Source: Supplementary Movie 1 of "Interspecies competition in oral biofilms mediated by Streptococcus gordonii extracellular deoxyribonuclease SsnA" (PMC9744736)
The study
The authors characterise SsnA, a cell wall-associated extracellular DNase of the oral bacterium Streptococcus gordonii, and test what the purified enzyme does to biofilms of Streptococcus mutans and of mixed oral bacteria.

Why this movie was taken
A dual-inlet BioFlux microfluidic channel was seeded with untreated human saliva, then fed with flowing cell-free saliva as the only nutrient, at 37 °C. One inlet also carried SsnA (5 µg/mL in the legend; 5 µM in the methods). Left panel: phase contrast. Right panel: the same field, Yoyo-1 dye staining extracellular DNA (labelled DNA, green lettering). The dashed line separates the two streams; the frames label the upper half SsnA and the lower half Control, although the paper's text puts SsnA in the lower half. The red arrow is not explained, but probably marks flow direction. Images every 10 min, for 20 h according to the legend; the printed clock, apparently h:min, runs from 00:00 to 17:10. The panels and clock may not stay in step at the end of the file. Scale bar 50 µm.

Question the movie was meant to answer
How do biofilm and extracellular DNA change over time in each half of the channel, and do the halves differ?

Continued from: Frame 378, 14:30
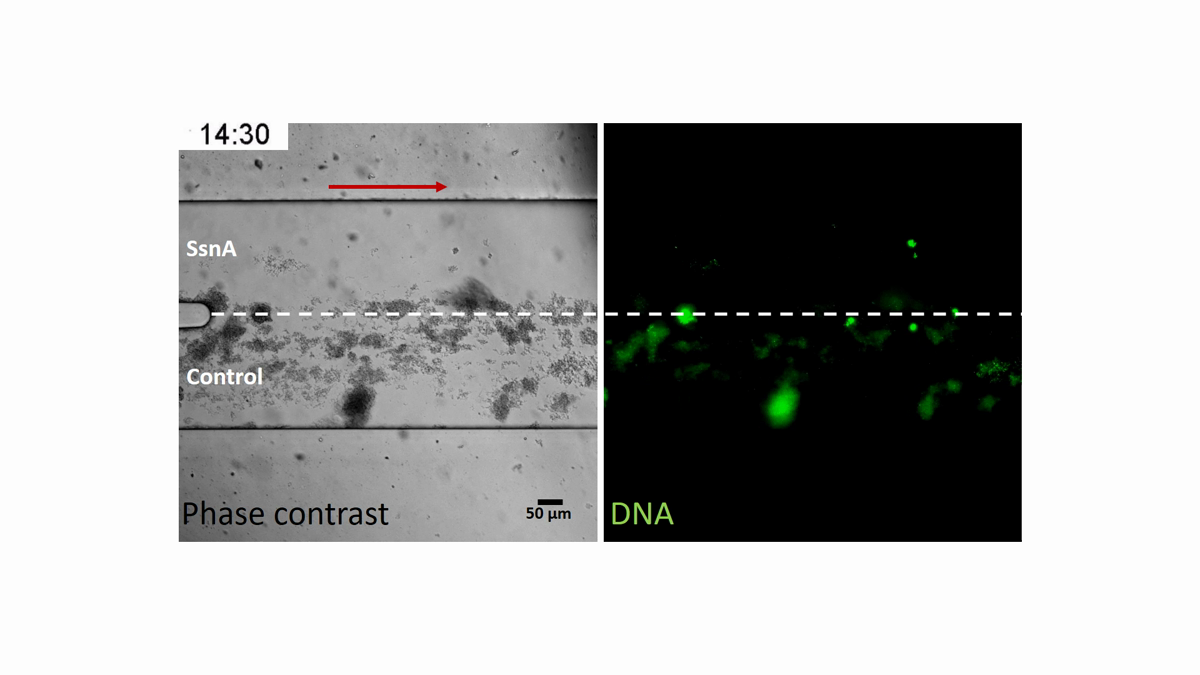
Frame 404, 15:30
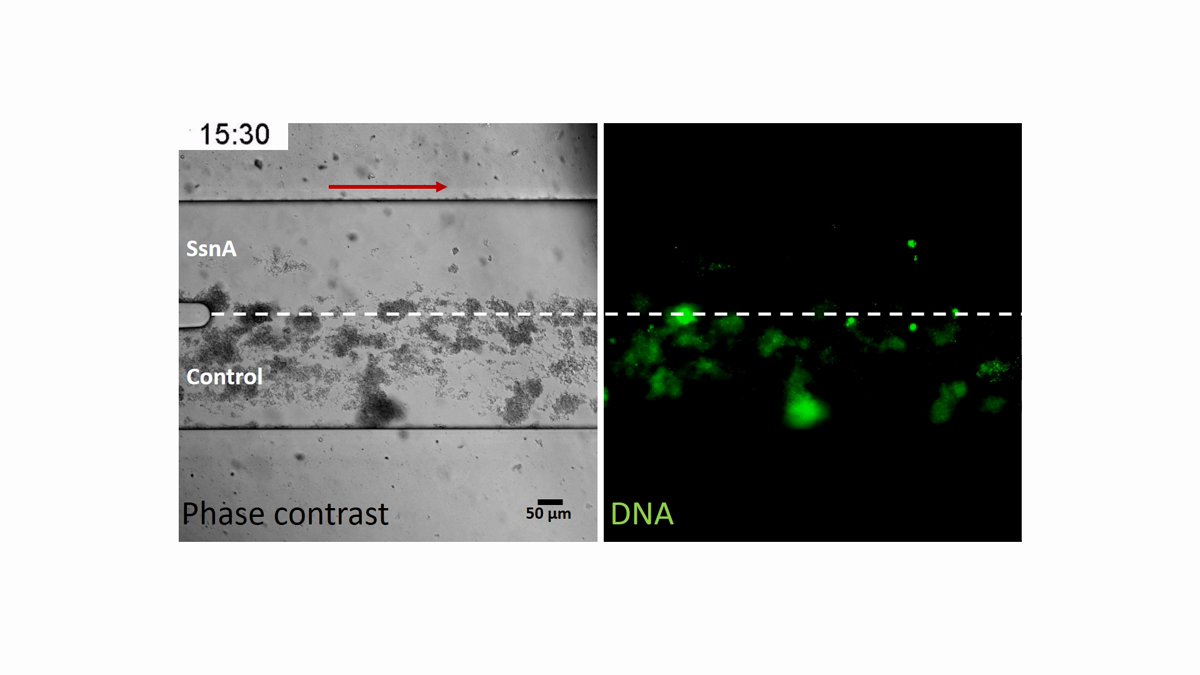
Control's attached clumps are now deforming under flow while new material piles in upstream, so the biofilm behaves as a soft, cohesive solid. The dense clump near the outer wall creeps about 30-40 µm downstream over the hour and draws out a DNA-stained tail toward the interface, probably because part of it stays anchored or snagged on neighbouring cells. Its DNA may help bear that strain, alongside polysaccharide and protein, but this movie cannot separate them.

Between 15:20 and 15:30, DNA-bearing clumps appear in upstream Control and beside the interface too abruptly for division, so these are probably further arrivals. Farther downstream, neighbouring clusters near the outer wall thicken and merge more gradually, as growth plus capture would predict.

The aggregate on the SsnA side is gone by 14:40, so it was passing through or weakly attached; its dim DNA says little about digestion. SsnA's patch gains about a quarter more area while its DNA signal roughly doubles, so exposure to enzyme has not stopped growth or removed all stainable DNA there. Along SsnA's margin and divider shoulder, however, biofilm as dark as Control's still has only a small fraction of its Yoyo-1 signal.

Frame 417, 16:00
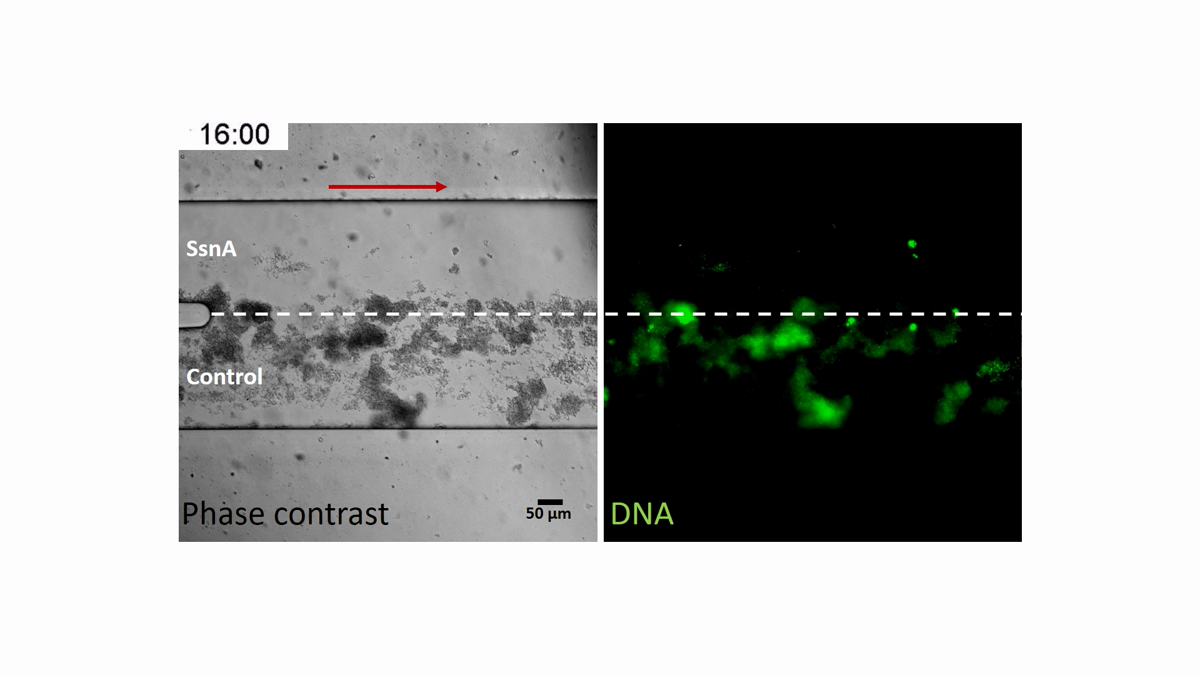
Control's biofilm is consolidating because its attached clusters catch moving aggregates. A DNA-bearing clump that was in upstream Control at 15:30 probably travels about 120 µm by 15:40. It then runs into a cluster nearer the interface and by 16:00 has drawn together with it into one dense mass, leaving thinner, dimmer material behind. Yoyo-1 signal rises as the material compacts, so the brightening probably reflects stacking more than new DNA release. A second clump at the interface seems to relocate similarly by 15:40, then stays astride the boundary with its DNA still stainable. The enzyme dose there is unknown, so this is no test of SsnA.

The dense clump near the outer wall stretches: its upstream end barely moves while its body shifts roughly 40 µm and pushes out a downstream lobe, mostly after 15:50. Its brightest DNA signal spreads and dims, as expected from thinning rather than DNA loss.

Deeper in SsnA, the main DNA spot is steady and the patch thickens slowly, with slightly more DNA, so that lane's interior gains biomass mainly by local growth rather than by catching large aggregates.

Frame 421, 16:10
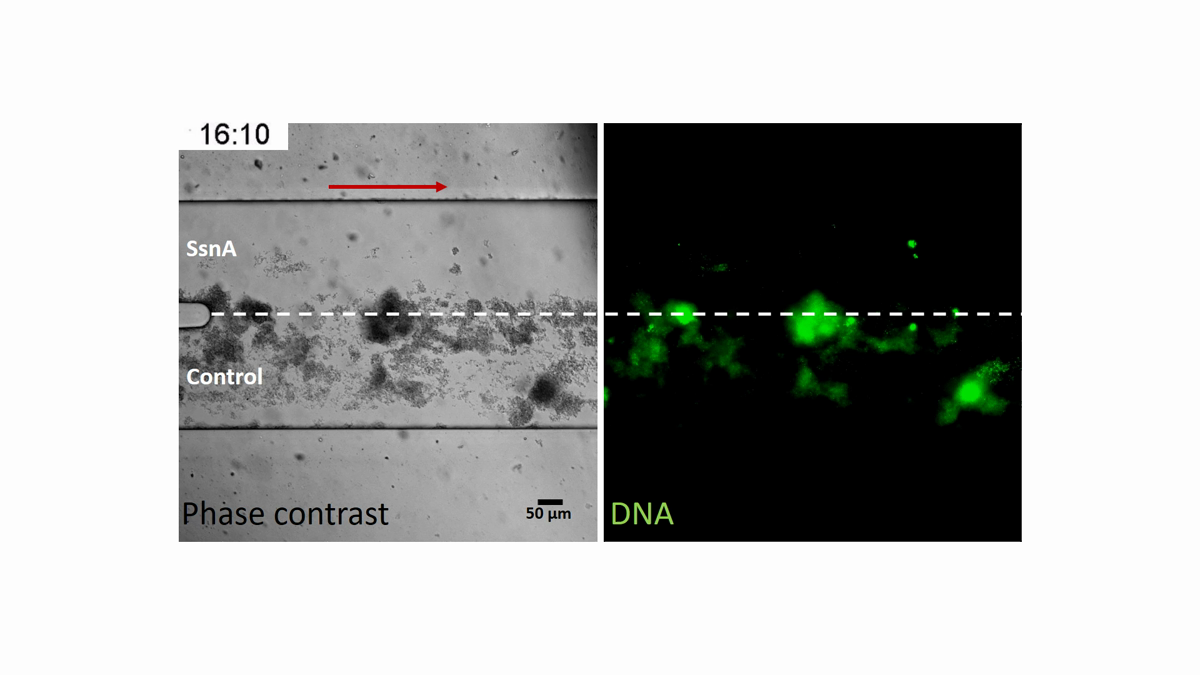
Control's stretched clump near the outer wall has failed under flow. Its dense, DNA-rich body is gone, leaving a thin, dimmer remnant around its upstream anchor. A compact mass with bright Yoyo-1 signal now sits about 280 µm downstream, joined to a cluster that was loose and dim at 16:00. Division could not add so much biomass in ten minutes, so this is probably the same body captured there, though the transit was not imaged. Material left behind suggests the clump tore internally rather than peeling off whole: its matrix, DNA included, held the body together but not to its base.

At the interface, the dense Control mass and the clump astride the boundary pull together into one rounded aggregate, roughly 100 µm across. The brighter signal again fits stacking. Its DNA remains stainable partly on the SsnA side, but thickness and uncertain dose could explain that.

Deeper in SsnA, the patch and DNA spots are unchanged.

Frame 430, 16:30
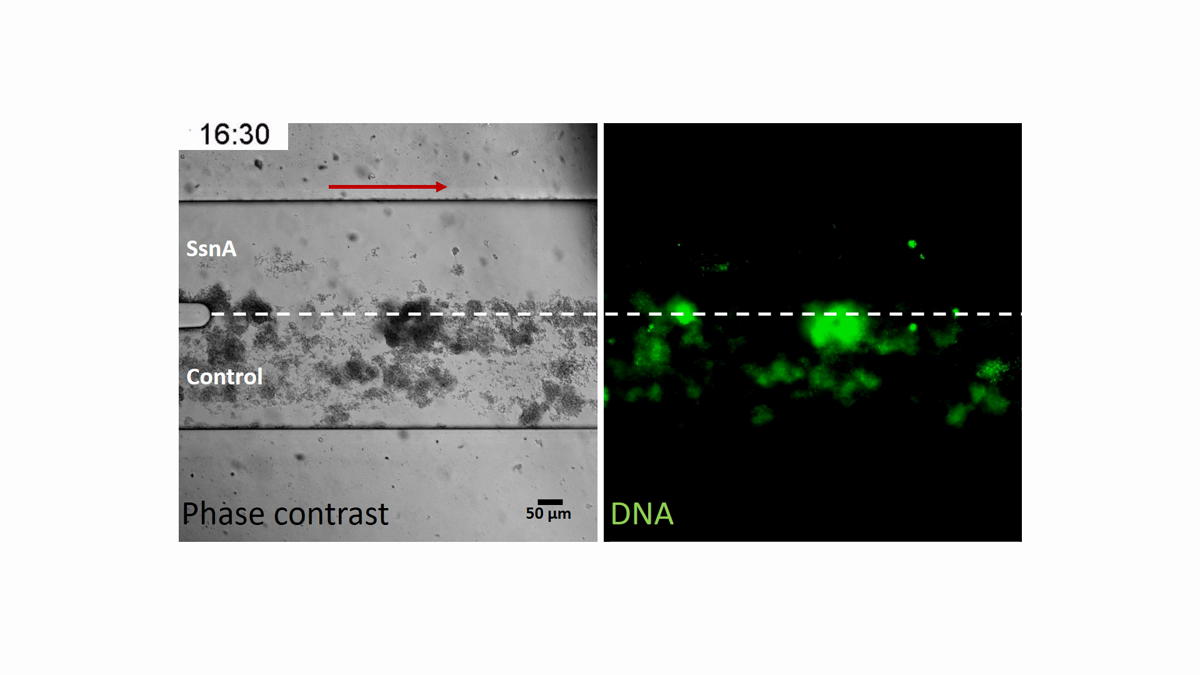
Control's biofilm is shedding biomass as well as gaining it. The compact, DNA-rich mass captured near the downstream outer wall at 16:10 is gone by 16:20, while the looser, dimmer cluster it had joined remains. The bond between those clumps was therefore probably weaker than the cluster's grip on the wall, and abundant stainable DNA did not prevent detachment.

Upstream, a DNA-bearing clump shows at the field's edge at 16:20, then is gone at 16:30, when several new clumps lie around the mid-channel cluster and near the outer wall. They are probably its fragments, perhaps mixed with an upstream cluster that also left its place.

The interface aggregate creeps about 35-40 µm downstream, elongates and draws its SsnA-side lobe back into Control. Biomass withdraws along with DNA, so flow and cohesion explain this better than selective DNA digestion. Deeper in SsnA, the main DNA spot holds and the patch adds little biomass, but its DNA signal rises by about a third, so DNA there is becoming stainable faster than it is removed.

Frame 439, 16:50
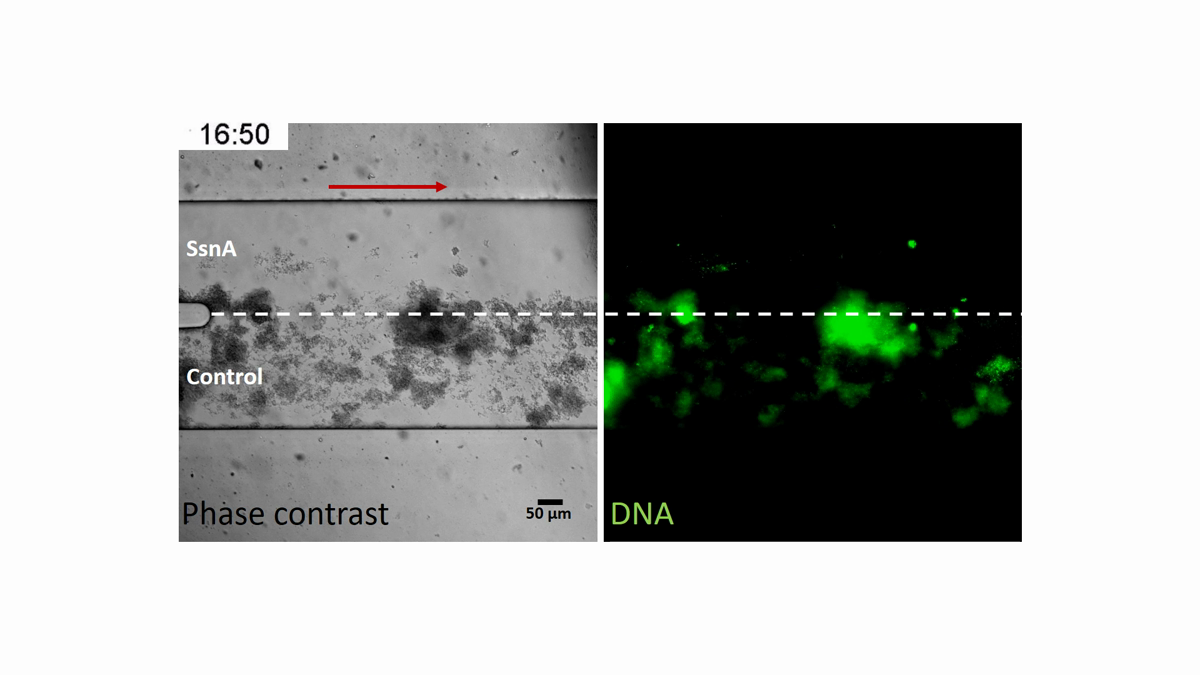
Control's large interface aggregate keeps gaining biomass by running into its neighbours. It slides roughly 35 µm downstream over these 20 minutes and joins the cluster ahead, and a continuous, bright Yoyo-1 signal now spans both. Stacking and contact probably explain that brightening better than a burst of lysis. The aggregate also pushes a DNA-bearing lobe back across the interface, so the withdrawal I described at 16:30 was temporary, as expected of a soft body reshaped by flow. Stainable DNA persists there, but its enzyme dose is still unknown.

The mid-channel clusters lose biomass and DNA signal together, mostly by 16:40, so detachment is likelier than DNA breakdown; the aggregate may have captured some of this material. At the upstream edge a bright, DNA-rich clump arrives by 16:50, again too fast for growth, so sources upstream are still feeding Control.

Deeper in SsnA, the patch and main DNA spot hold steady, although the tiny DNA speck beside the spot is gone, probably swept away or digested.

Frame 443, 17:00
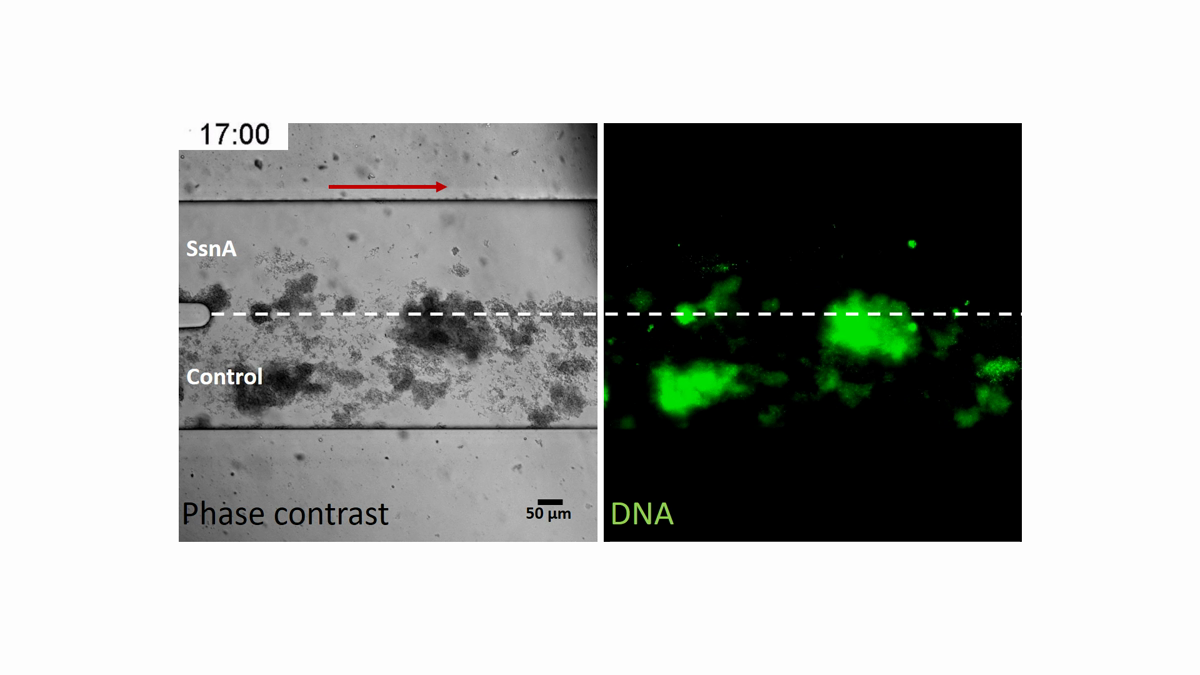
Control's biofilm is again being rebuilt from upstream: the DNA-rich clump that had just entered probably travels 100-150 µm in ten minutes and now lies mid-lane as a dense mass roughly 200 µm long, tapering into an attached cluster ahead. The upstream clusters in or beside its path are gone or covered, so it probably gathered some of them, with their DNA, as it passed. A cluster nearer the outer wall keeps its place, so anchoring varies between neighbours.

Near the divider, the clump on the interface comes apart. Its bright core persists, while a dimmer lobe is drawn downstream and up to about 80 µm into the SsnA side. Its DNA remains stainable; the dimness fits thinning as well as digestion, and this brief exposure cannot separate them.

The large interface aggregate barely advances but becomes rounder, consistent with cohesion after merging. Deeper in SsnA, the patch and main DNA spot are unchanged.

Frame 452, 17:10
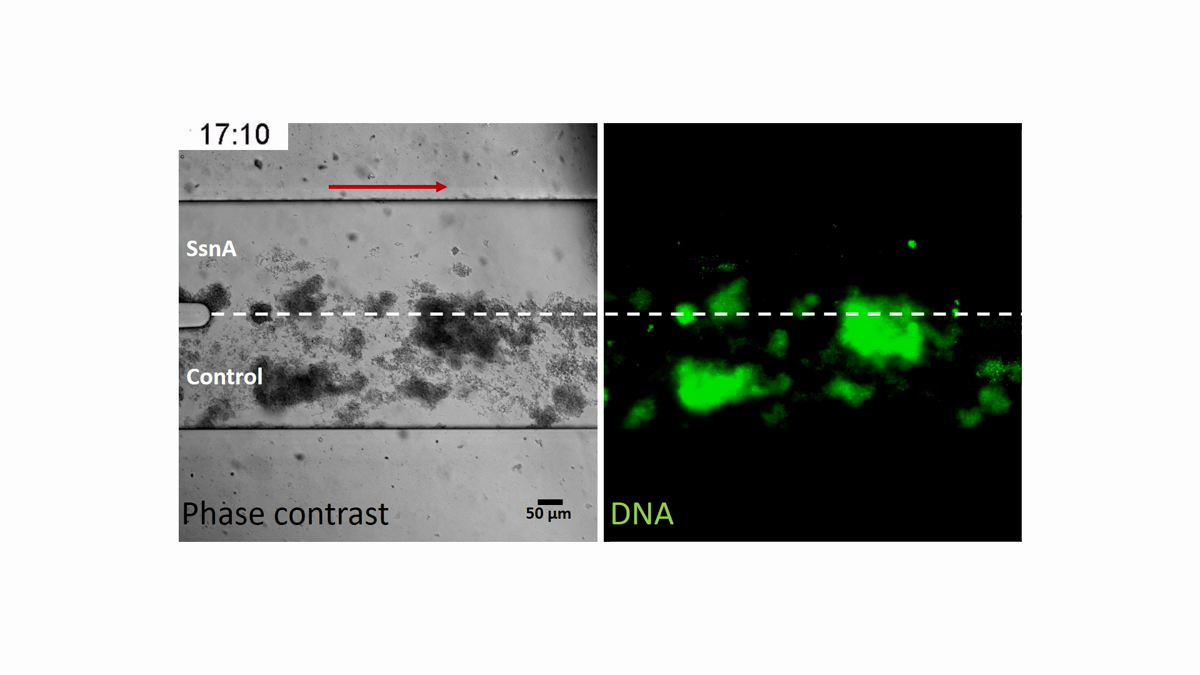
Control's biofilm keeps exchanging and compacting whole aggregates. The mid-lane mass slides roughly 45 µm downstream, and the big interface aggregate about 25 µm. A new DNA-bearing clump appears beside the bright core near the divider, then in the next image probably lies about 160 µm downstream. Another arrives late at the upstream outer wall, while a mid-channel cluster draws in its loose upstream part and its Yoyo-1 signal brightens, again fitting stacking. The printed clock stops at 17:10 while these changes continue, so the movements cannot be given rates.

The lobe in SsnA reaches about as far in as before, but rounds up, drifts some 30 µm downstream and stains more strongly, probably by compacting; digestion has not visibly outpaced that. A small clump with dim DNA lies just across the interface. Deeper in SsnA, the patch and main DNA spot change little.

Overall, Control has accumulated far more biomass and DNA. The SsnA lane is not free of growth: its patch has enlarged since landing, and its margin is lined with biofilm that for hours stained much less than equally dark Control material. That pattern is compatible with DNA digestion. With one channel and shared upstream sources, uneven seeding and biofilm age remain possible, and the swapped lane labels leave even the direction of the effect to be confirmed.

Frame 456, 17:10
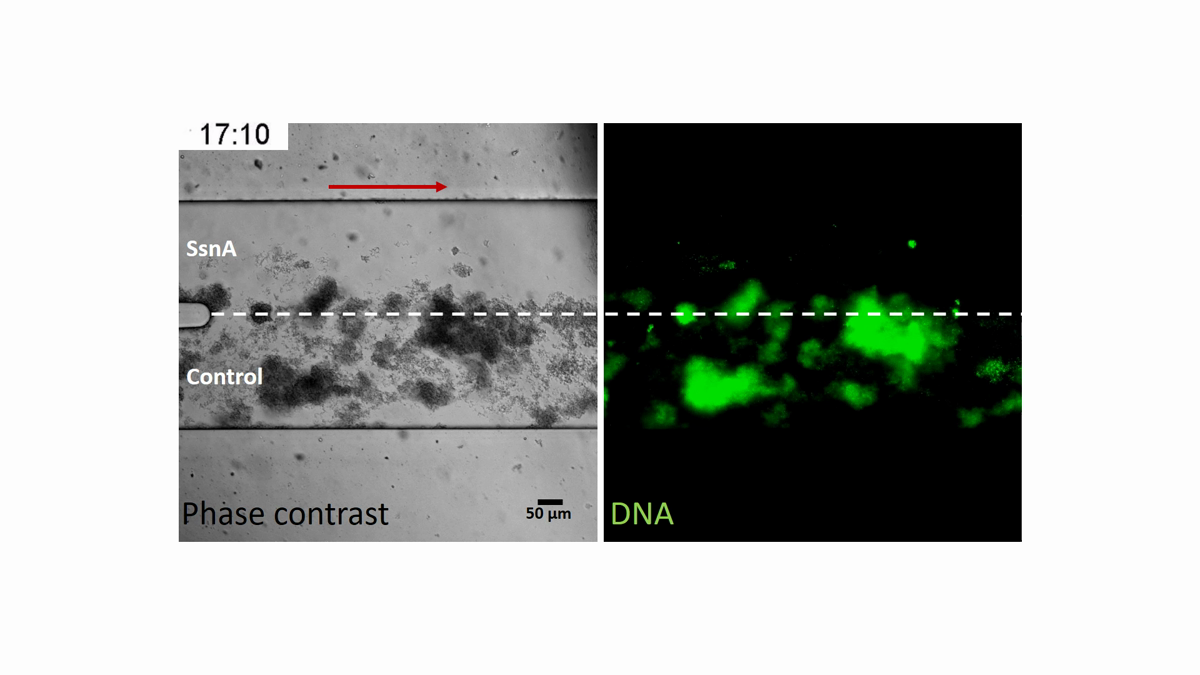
Flow is still rearranging Control's biofilm faster than growth could. The mid-lane mass creeps roughly 10-15 µm. The big interface aggregate, its upstream side almost still, spreads downstream and sends a DNA-bearing lobe toward the outer wall, as a soft, partly anchored body would. Several dimly stained clumps now bridge the gap behind it, probably arrivals or fragments of neighbours. Near the outer wall the upstream clump slides about 40 µm, and downstream one of two adjacent clusters leaves its place, probably for the field's edge, while the other holds.

The lobe in SsnA shifts about 30 µm downstream and narrows, and its Yoyo-1 signal becomes more concentrated. Compaction explains that well. Any digestion there has not visibly outpaced it, though the dose near the interface is unknown. Deeper in SsnA, the patch and main DNA spot hold, so the lane contrast remains. The clock is still stuck at 17:10, so I give no rates.

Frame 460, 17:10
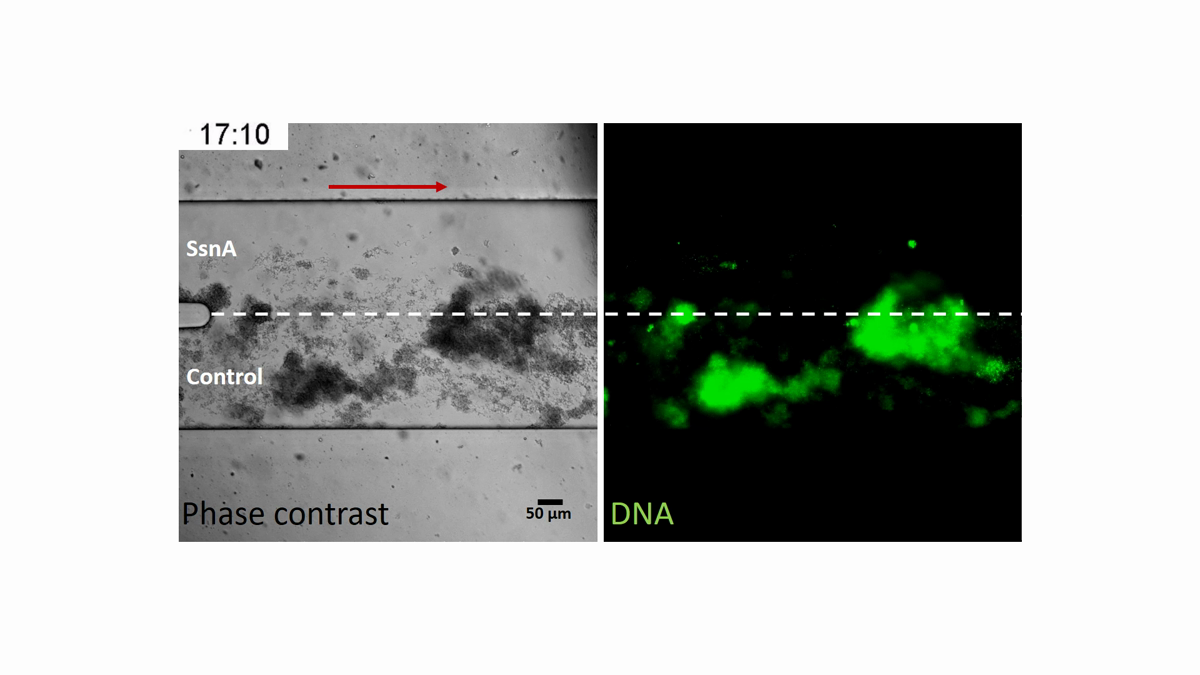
Flow has swept much of the loose material in and beside Control into or past the big interface aggregate, which may have acted as a trap. The stained lobe in SsnA and several clumps between it and the aggregate have left their places. Where the lobe had lain, many small, faintly stained granular clusters now dot the SsnA side up to roughly 90 µm from the interface, so the passing material probably shed cells there, as an earlier clump did in Control. Over the same interval the aggregate thickens downstream and extends about 75 µm into SsnA, so it probably caught some of the rest. Its new outer fringe is biomass with only dim Yoyo-1 signal; thin or defocused material could explain that as well as digestion. Its denser DNA across the interface still stains.

The mid-lane mass slides roughly 20-25 µm and gains a stained tail reaching about 100 µm ahead, made of stretched or captured material. A cluster near the outer wall is lost, while the granular downstream colony holds and now touches the aggregate.

Deeper in SsnA, the patch and main DNA spot remain in place with little change. With the clock stuck, transit speeds stay unknown.

